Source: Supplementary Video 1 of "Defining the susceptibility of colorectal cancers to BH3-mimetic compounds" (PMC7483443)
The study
The authors treat human colorectal cancer cell lines, mouse xenografts and patient-derived tumour organoids with small molecules (BH3 mimetics) that inhibit the pro-survival proteins BCLxL, MCL1 or BCL2, alone or combined, and measure viability.

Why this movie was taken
It follows the viability of one patient-derived colorectal tumour organoid line (organoid #5, according to the figure legend) over time. Brightfield is overlaid with propidium iodide (PI, red), a dye that enters cells whose membrane has lost integrity and so marks dead cells. Four wells are shown: DMSO (vehicle control, top left); BCLxL_i (BCLxL inhibitor, A1331852 in the paper, top right); BCLxL_i + MCL1_i (plus MCL1 inhibitor, bottom left); BCLxL_i + MCL1_i + VEN (plus venetoclax, BCL2 inhibitor, bottom right). Doses for the movie are not stated. Printed clocks give brightfield and PI acquisition times separately, from 0 to about 24 h (read as days:hours:minutes:seconds); the frame interval is not stated. Scale bars 200 µm.

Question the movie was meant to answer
Does PI staining of the organoids change over time under each treatment, and if so when and in which organoids?

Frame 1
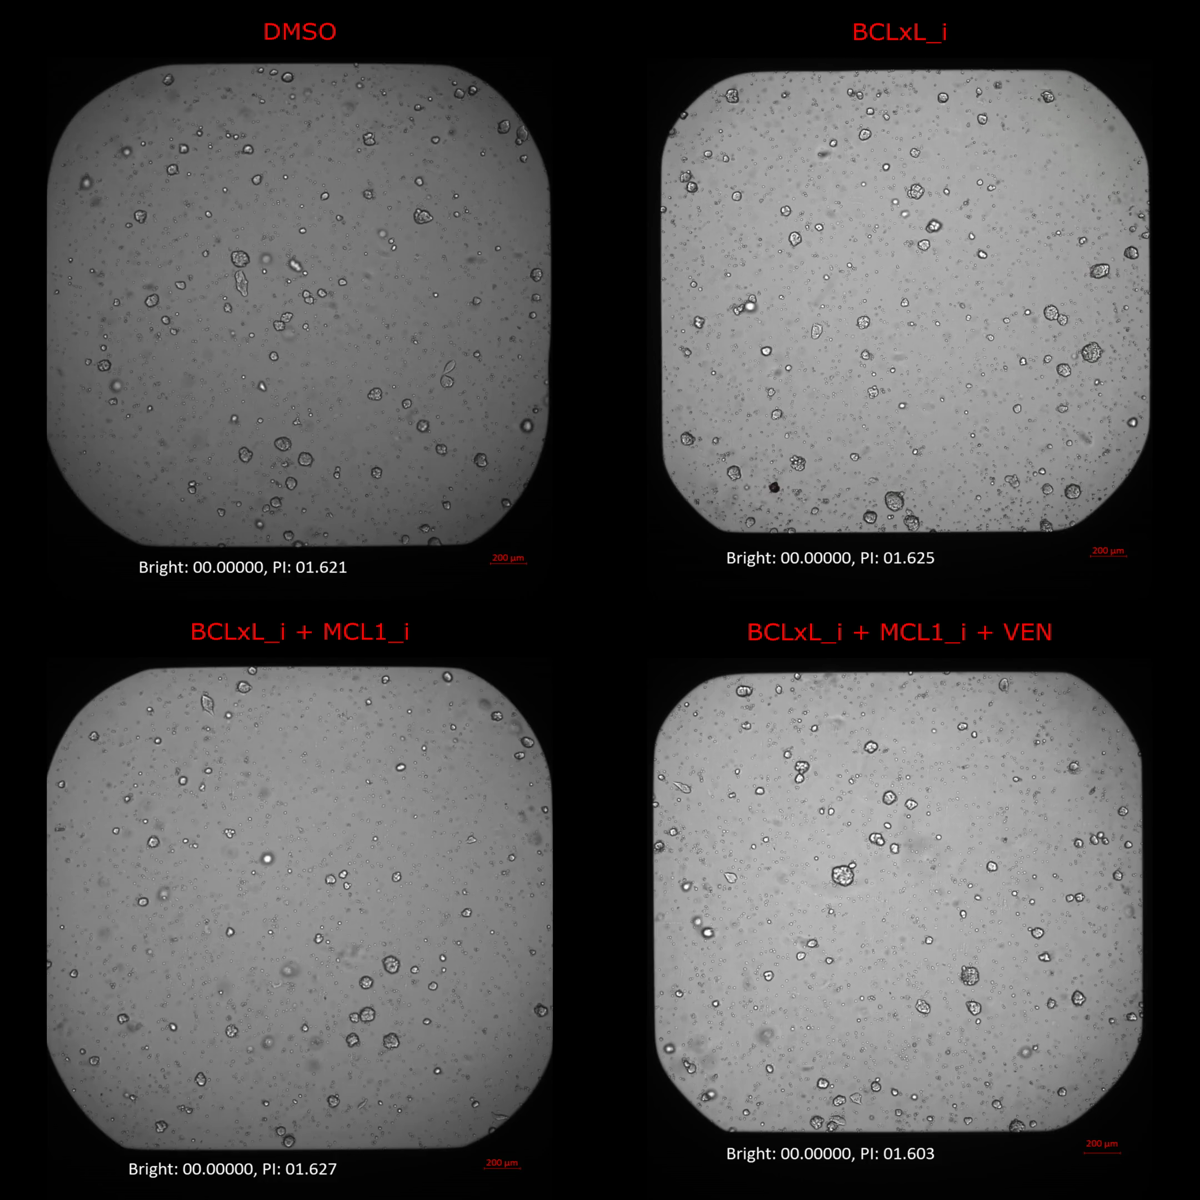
Each well holds dozens of colorectal tumour organoids, clusters of epithelial cancer cells grown from one patient's tumour. Most are compact and rounded, from about 40 to 100 µm across, and a few are elongated. Much smaller specks lie between them, probably single cells, fragments or matrix debris.

In cells like these, survival depends on the balance within the BCL2 family. BCLxL, MCL1 and BCL2 sequester pro-apoptotic BH3-only proteins and restrain BAX and BAK. BH3 mimetics occupy the grooves of these guardians. If too little guardian capacity remains, BAX and BAK permeabilise the mitochondria, cytochrome c escapes and caspases dismantle the cell. Cultured organoids have no phagocytes to clear the corpses, so dying cells eventually lose membrane integrity and admit PI, which therefore reports a late step, after commitment to death. Blocking one, two or three guardians asks which of them this tumour relies on, and whether they cover for each other.

At time zero, no PI signal is discernible in any well, and the organoids have well-defined edges in all four. The wells thus start from a similar, largely membrane-intact state, although PI may still be diffusing in and faint staining could fall below the display threshold. Organoid number and size differ between wells, so each is best compared with its own start.

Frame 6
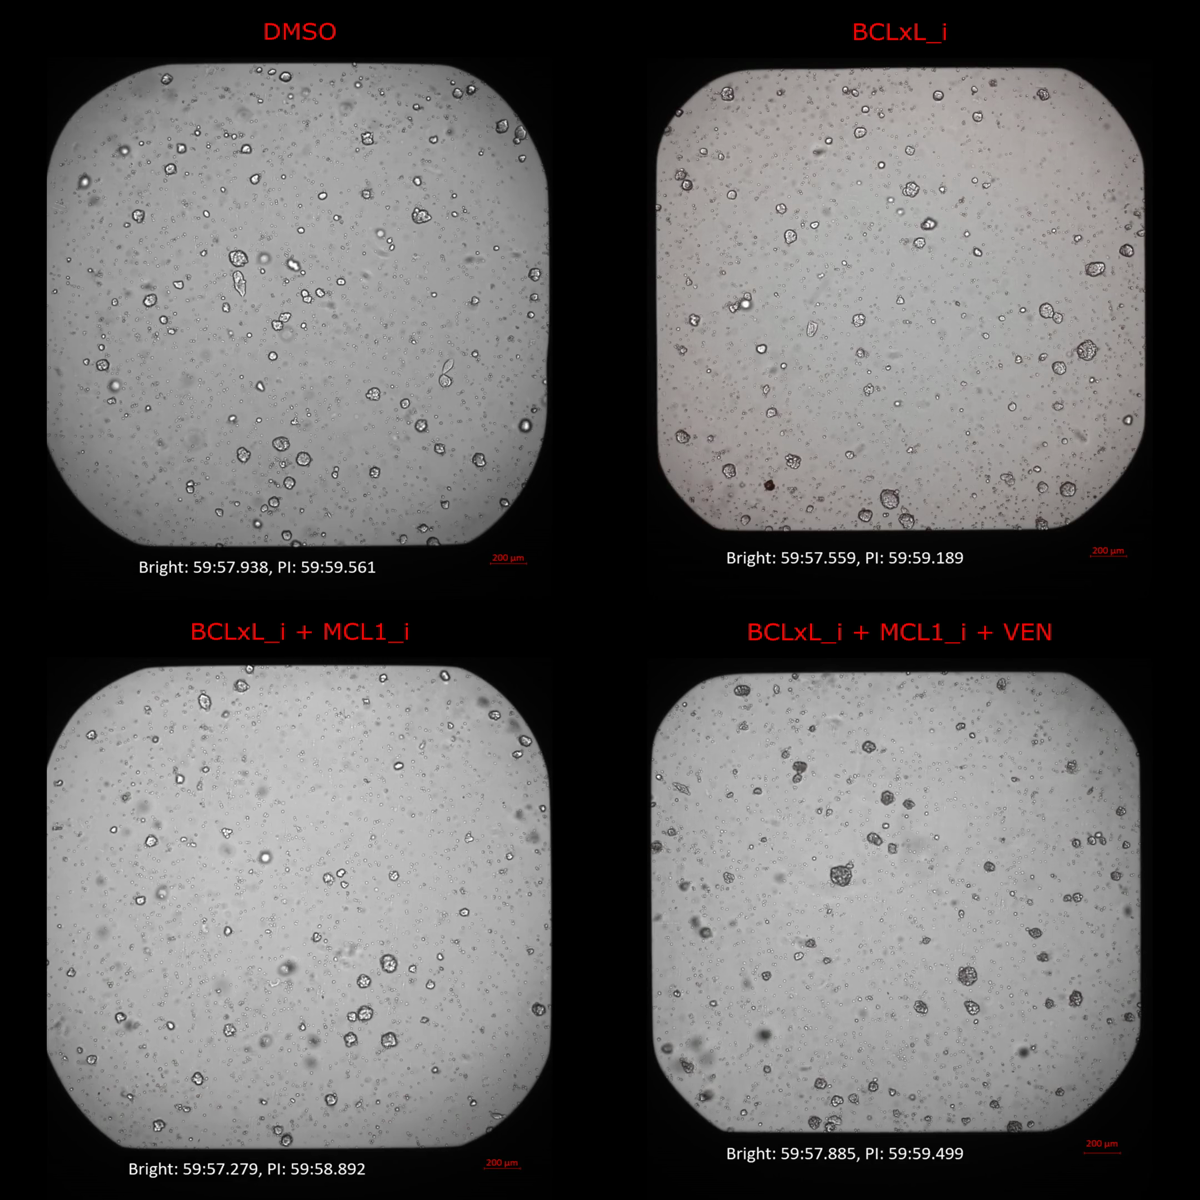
After about one hour, no organoid in any well shows discernible PI uptake, so membranes still appear intact. The faint diffuse tint across the BCLxL_i well lies in the background rather than in organoids, so it does not report death.

DMSO and BCLxL_i organoids keep their size and outlines, as do most in-focus organoids under BCLxL_i + MCL1_i. Under the triple combination, many organoids have become darker and more granular, including the large central cluster, while keeping roughly the same diameter. Early apoptosis could produce this before PI entry: with all three guardians blocked, BAX and BAK may already be permeabilising mitochondria, and condensing, blebbing cells would scatter more light. In other cells, BH3-mimetic combinations can trigger this step within hours. However, out-of-focus objects in this well also turned from pale to dark, so a focal shift could account for some or all of the darkening. Later PI entry into these same organoids would support early death.

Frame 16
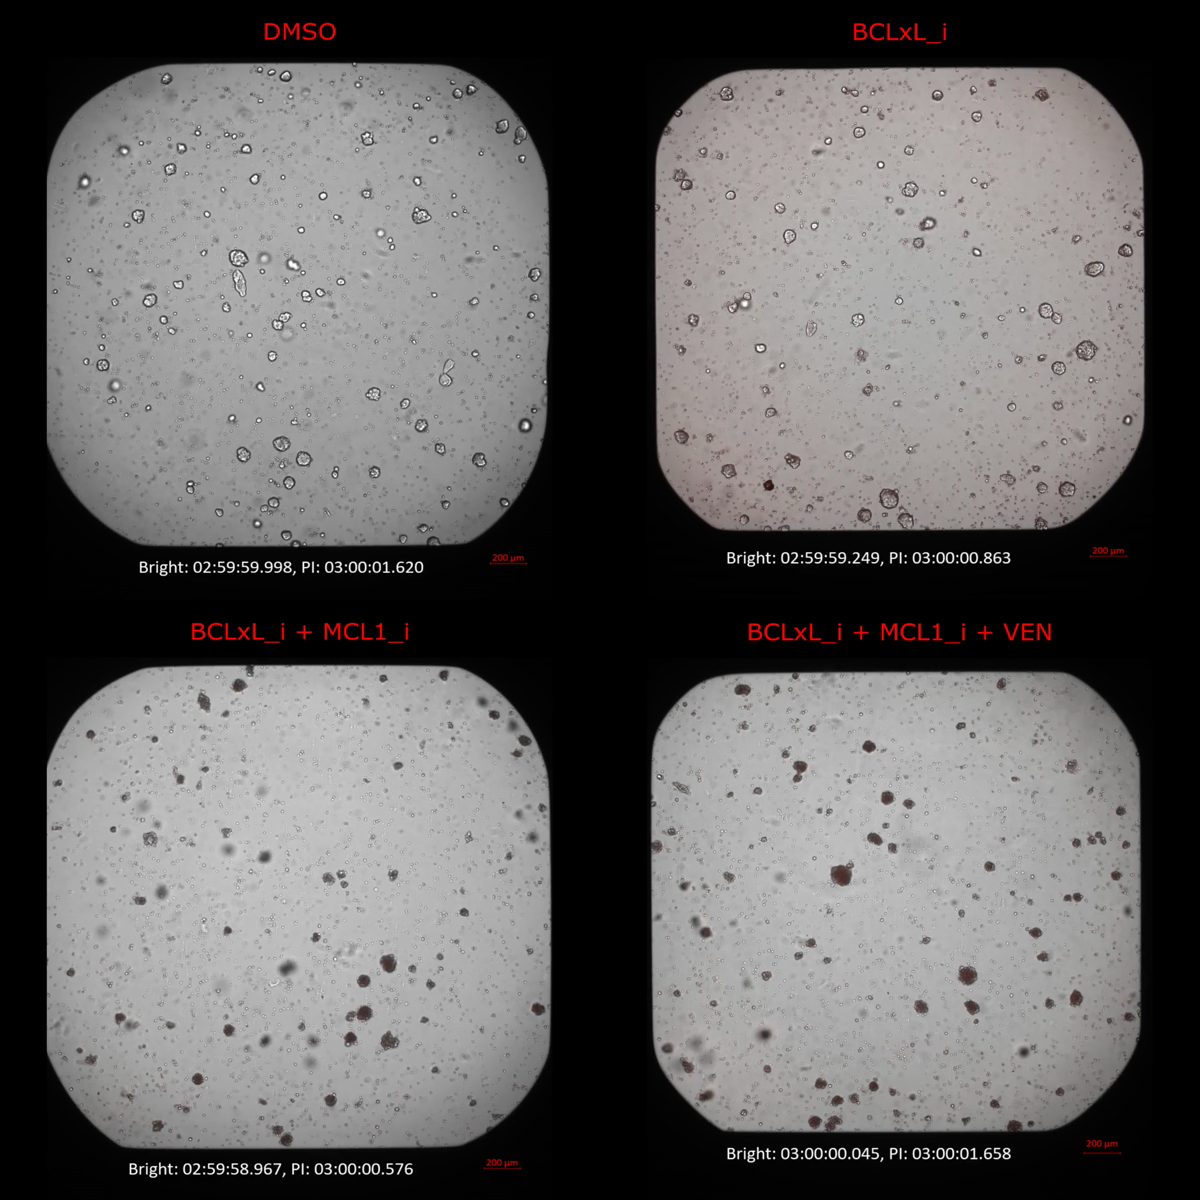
The organoids that have lost both BCLxL and MCL1 function are now dying. Under BCLxL_i + MCL1_i, most darken, contract slightly and turn granular by about 2 h, when faint PI shows in a few of the larger ones, and by 3 h more are PI-positive. Under the triple combination, the organoids that had darkened at 1 h, including the large central cluster, take up PI by 2 h. This order, darkening and then PI entry, supports the early-death reading over a focal shift. Cells probably condense and bleb after mitochondrial permeabilisation, then lose membrane integrity, though PI alone cannot prove apoptosis.

DMSO organoids are unchanged. Most BCLxL_i organoids keep their outlines, but a few look darker and one or two of these already stain faintly above the background tint. MCL1 therefore probably covers for blocked BCLxL in most organoids, although without a well given MCL1 inhibitor alone, dependence on MCL1 by itself is not excluded. The triple well runs about an hour ahead, perhaps because BCL2 provides a small remaining buffer, but one well per condition cannot exclude well-to-well variation.

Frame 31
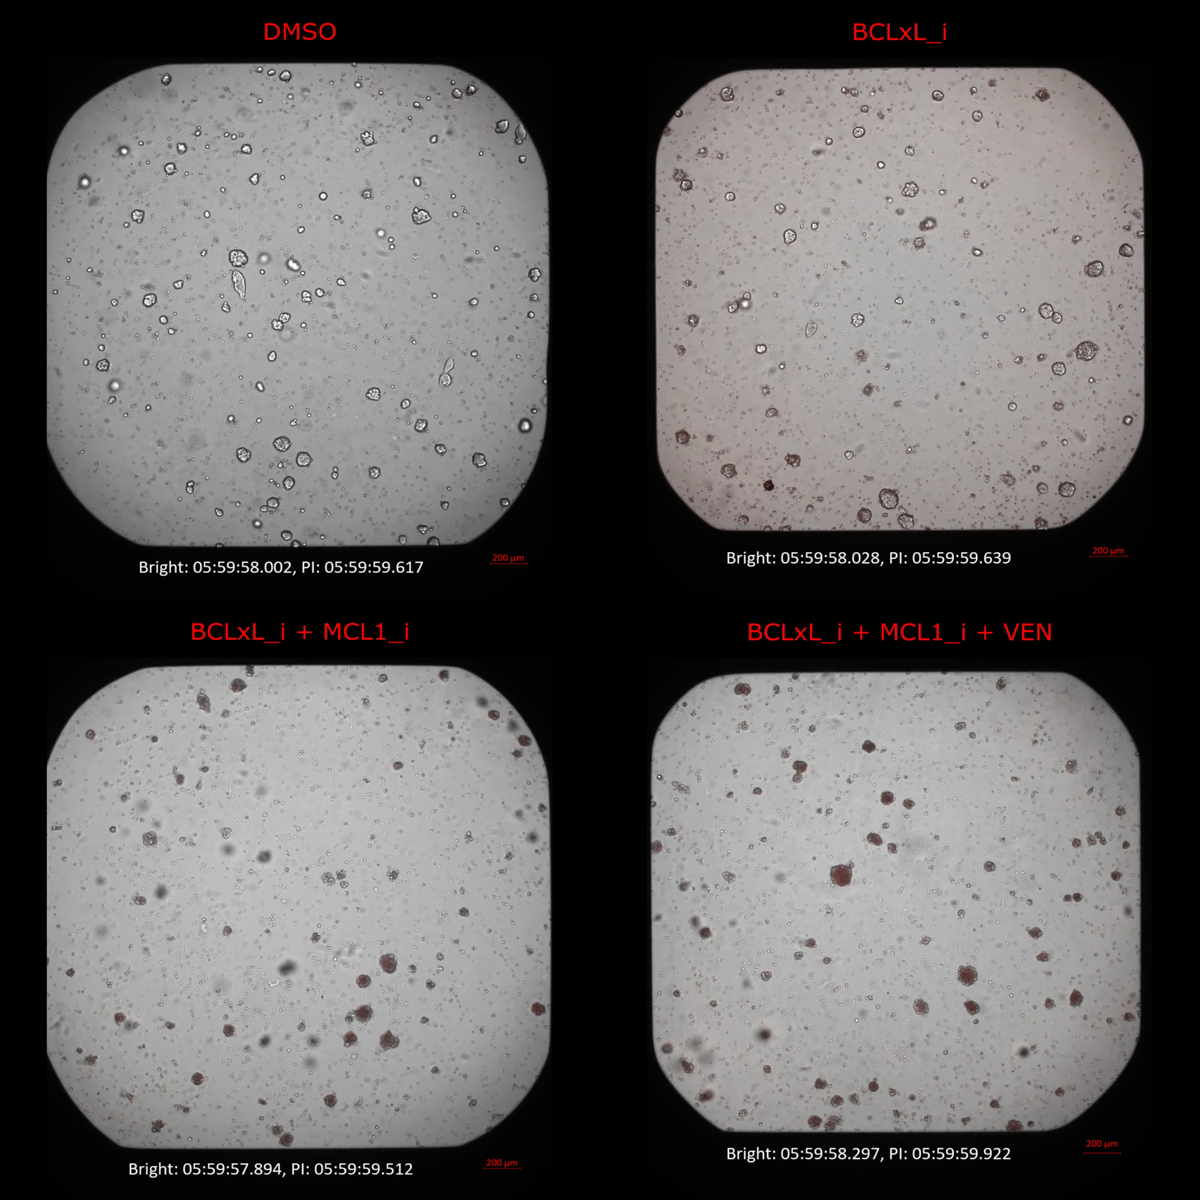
The organoids under BCLxL_i + MCL1_i and under the triple combination are moving deeper into late death rather than starting a new phase. From 3 to 6 h, PI signal builds gradually in organoids that were already positive, and under BCLxL_i + MCL1_i it also becomes clear in more of the smaller ones. More cells within each cluster are probably losing membrane integrity, and PI keeps binding their exposed nucleic acids. The dead clusters stay in place at about the same diameter, so membrane failure has not made them fall apart. With both combination wells now widely PI-positive, venetoclax's apparent advantage is mainly one of timing. Some smaller clusters under BCLxL_i + MCL1_i remain grey, so they may be dying later or staining too faintly to see.

DMSO organoids are unchanged. Most BCLxL_i organoids also keep their outlines, but death is beginning to spread slowly: from one or two organoids stained above the background tint at 3 h to roughly seven of the 50 or so larger ones at 6 h. One of them has contracted and darkened. The small opaque body beside it was already almost black at time zero, so it does not report drug-induced death. Blocking BCLxL alone is still tolerated by most organoids, consistent with cover by MCL1.

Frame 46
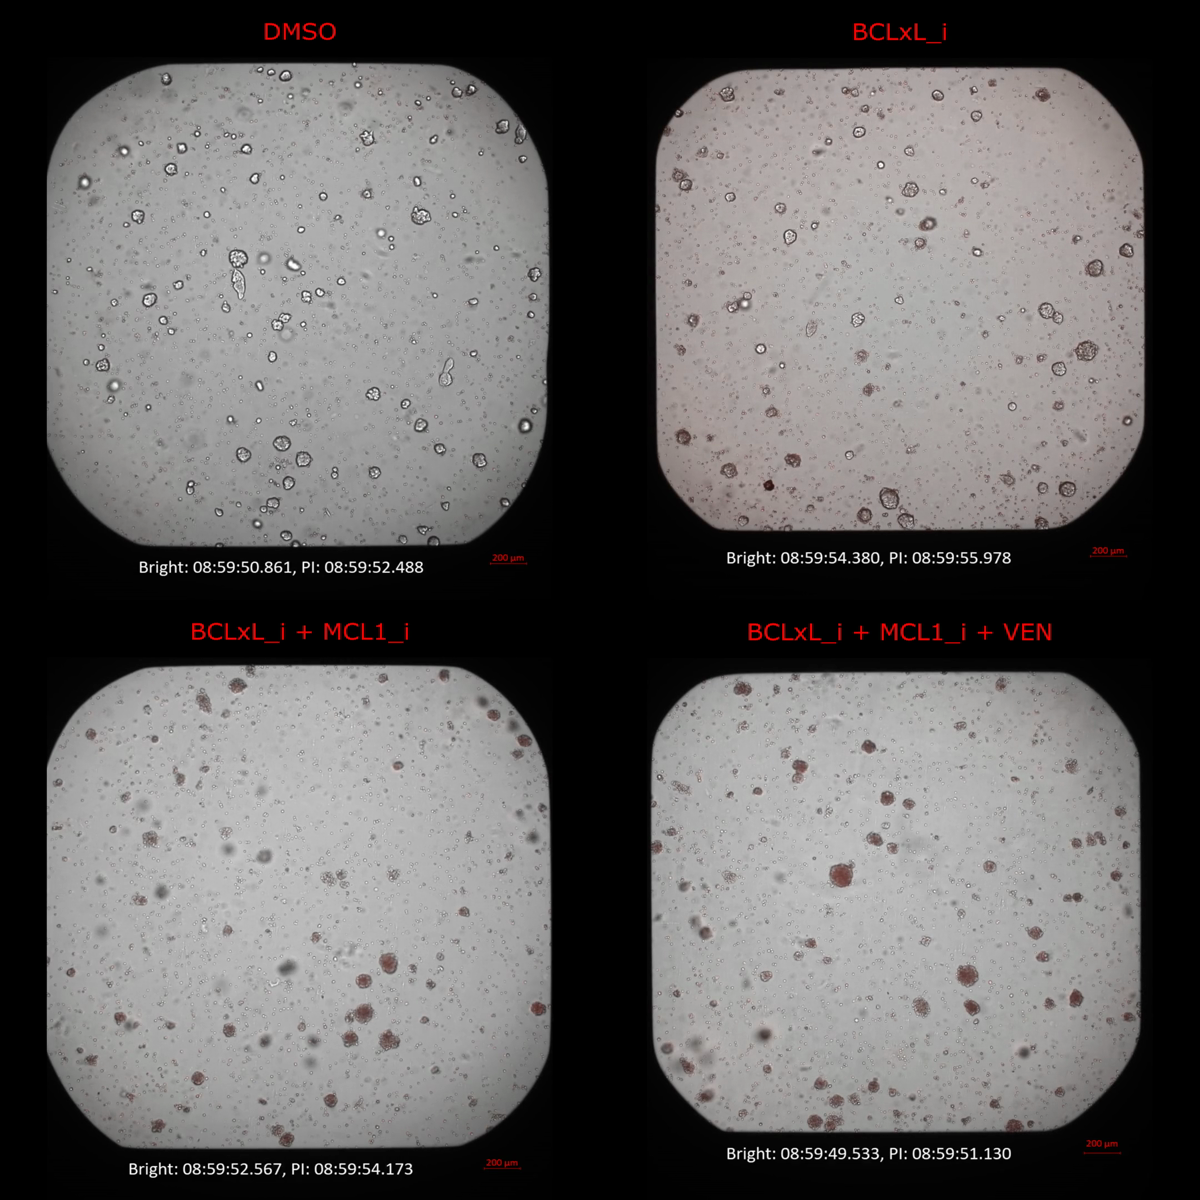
Death is still advancing in the two combination wells between 6 and 9 h, though more slowly than at onset. Under BCLxL_i + MCL1_i, mean PI signal in the larger clusters rises by about half, and more of them become clearly positive; under the triple combination it rises by about a fifth, including in the big central cluster. PI is probably reaching nucleic acids deeper in each cluster while further cells lose membrane integrity. The clusters keep their place but become paler and slightly wider after their earlier darkening and contraction, as if leaking cells were swelling and loosening. Several small clusters under BCLxL_i + MCL1_i are still mostly grey, so PI alone does not settle whether they are alive, but their granular, poorly defined edges resemble those of dying neighbours.

DMSO organoids show no clear PI. Under BCLxL_i, most organoids remain sharply outlined, but the number stained above the tint rises from about seven to eleven of 50. Tolerance of BCLxL loss is thus not uniform: some organoids are dying on a delay of several hours, while most still hold.

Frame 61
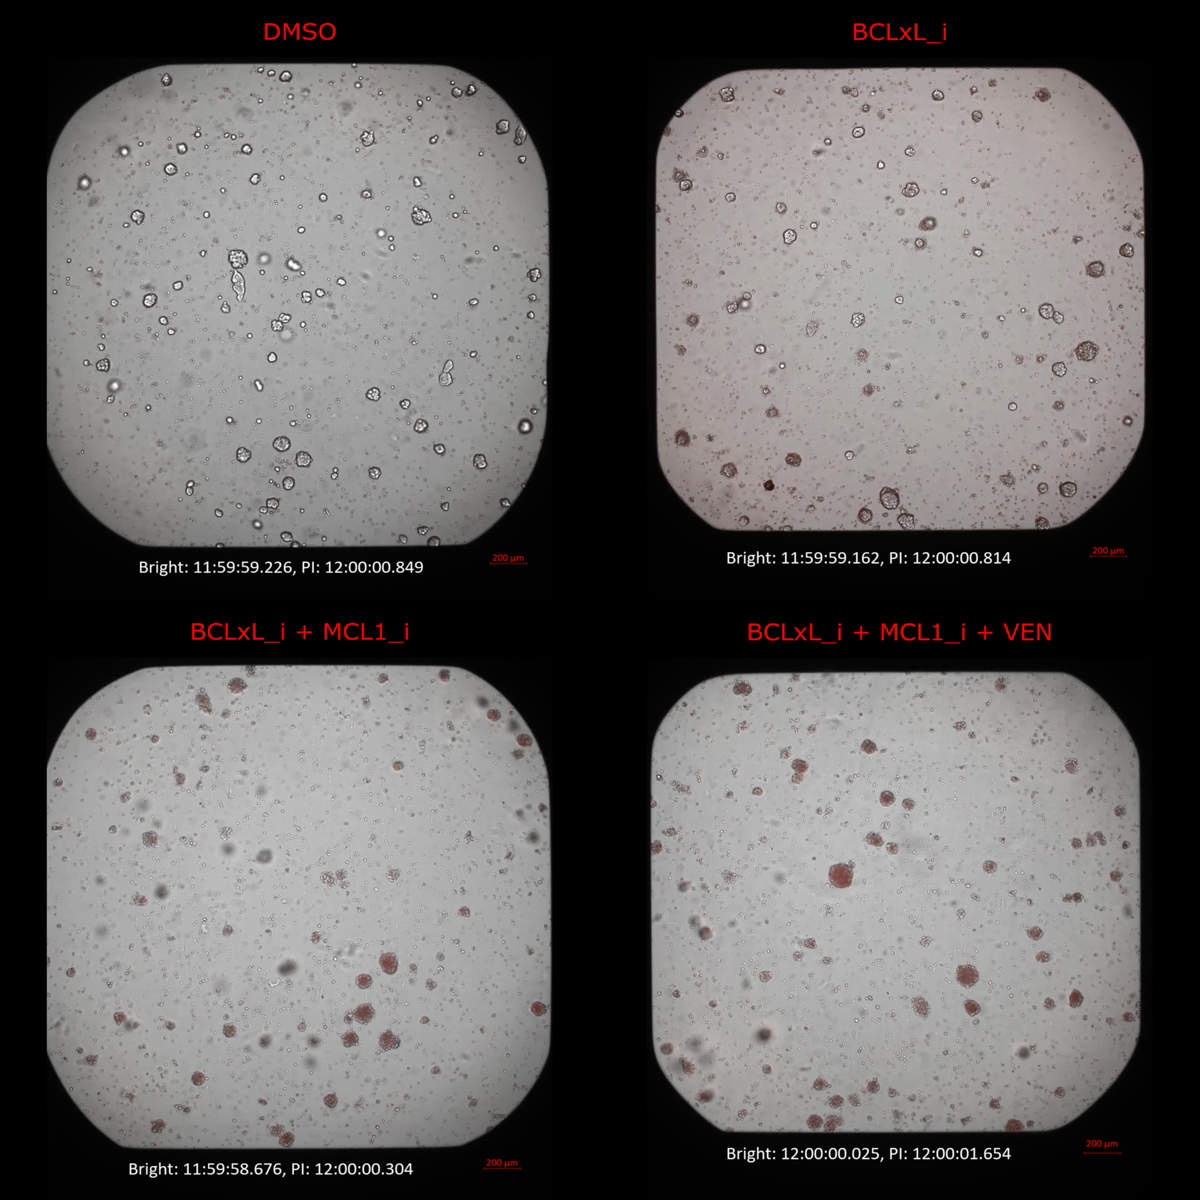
The two wells without working BCLxL and MCL1 keep gaining PI between 9 and 12 h, by roughly a fifth to a quarter in the larger clusters, and none regains a smooth, clear outline. Many of these clusters also widen, including the large central one in the triple well. Unengulfed apoptotic cells are known to pass into secondary necrosis, losing membrane integrity over time [PMC10657445], so the clusters are probably swelling and loosening as their cells leak. The small, loose clusters under BCLxL_i + MCL1_i, grey until now, begin to show faint PI while staying ragged and granular, which suggests late membrane failure rather than recovery.

Under BCLxL_i, death spreads further, from about eleven to nearly twenty of 50 larger organoids stained above the background tint, while many, including some large ones, stay sharply outlined. Several of the affected organoids are stained mainly in a loose outer fringe around a clear core, so part of an organoid can die while the rest persists.

DMSO organoids keep their outlines, with PI confined to scattered specks and faint traces at a few edges. Many have become slightly larger, about 10% in outline area since the first hour, and more lobed. Culture and imaging alone therefore do not explain the widespread death.

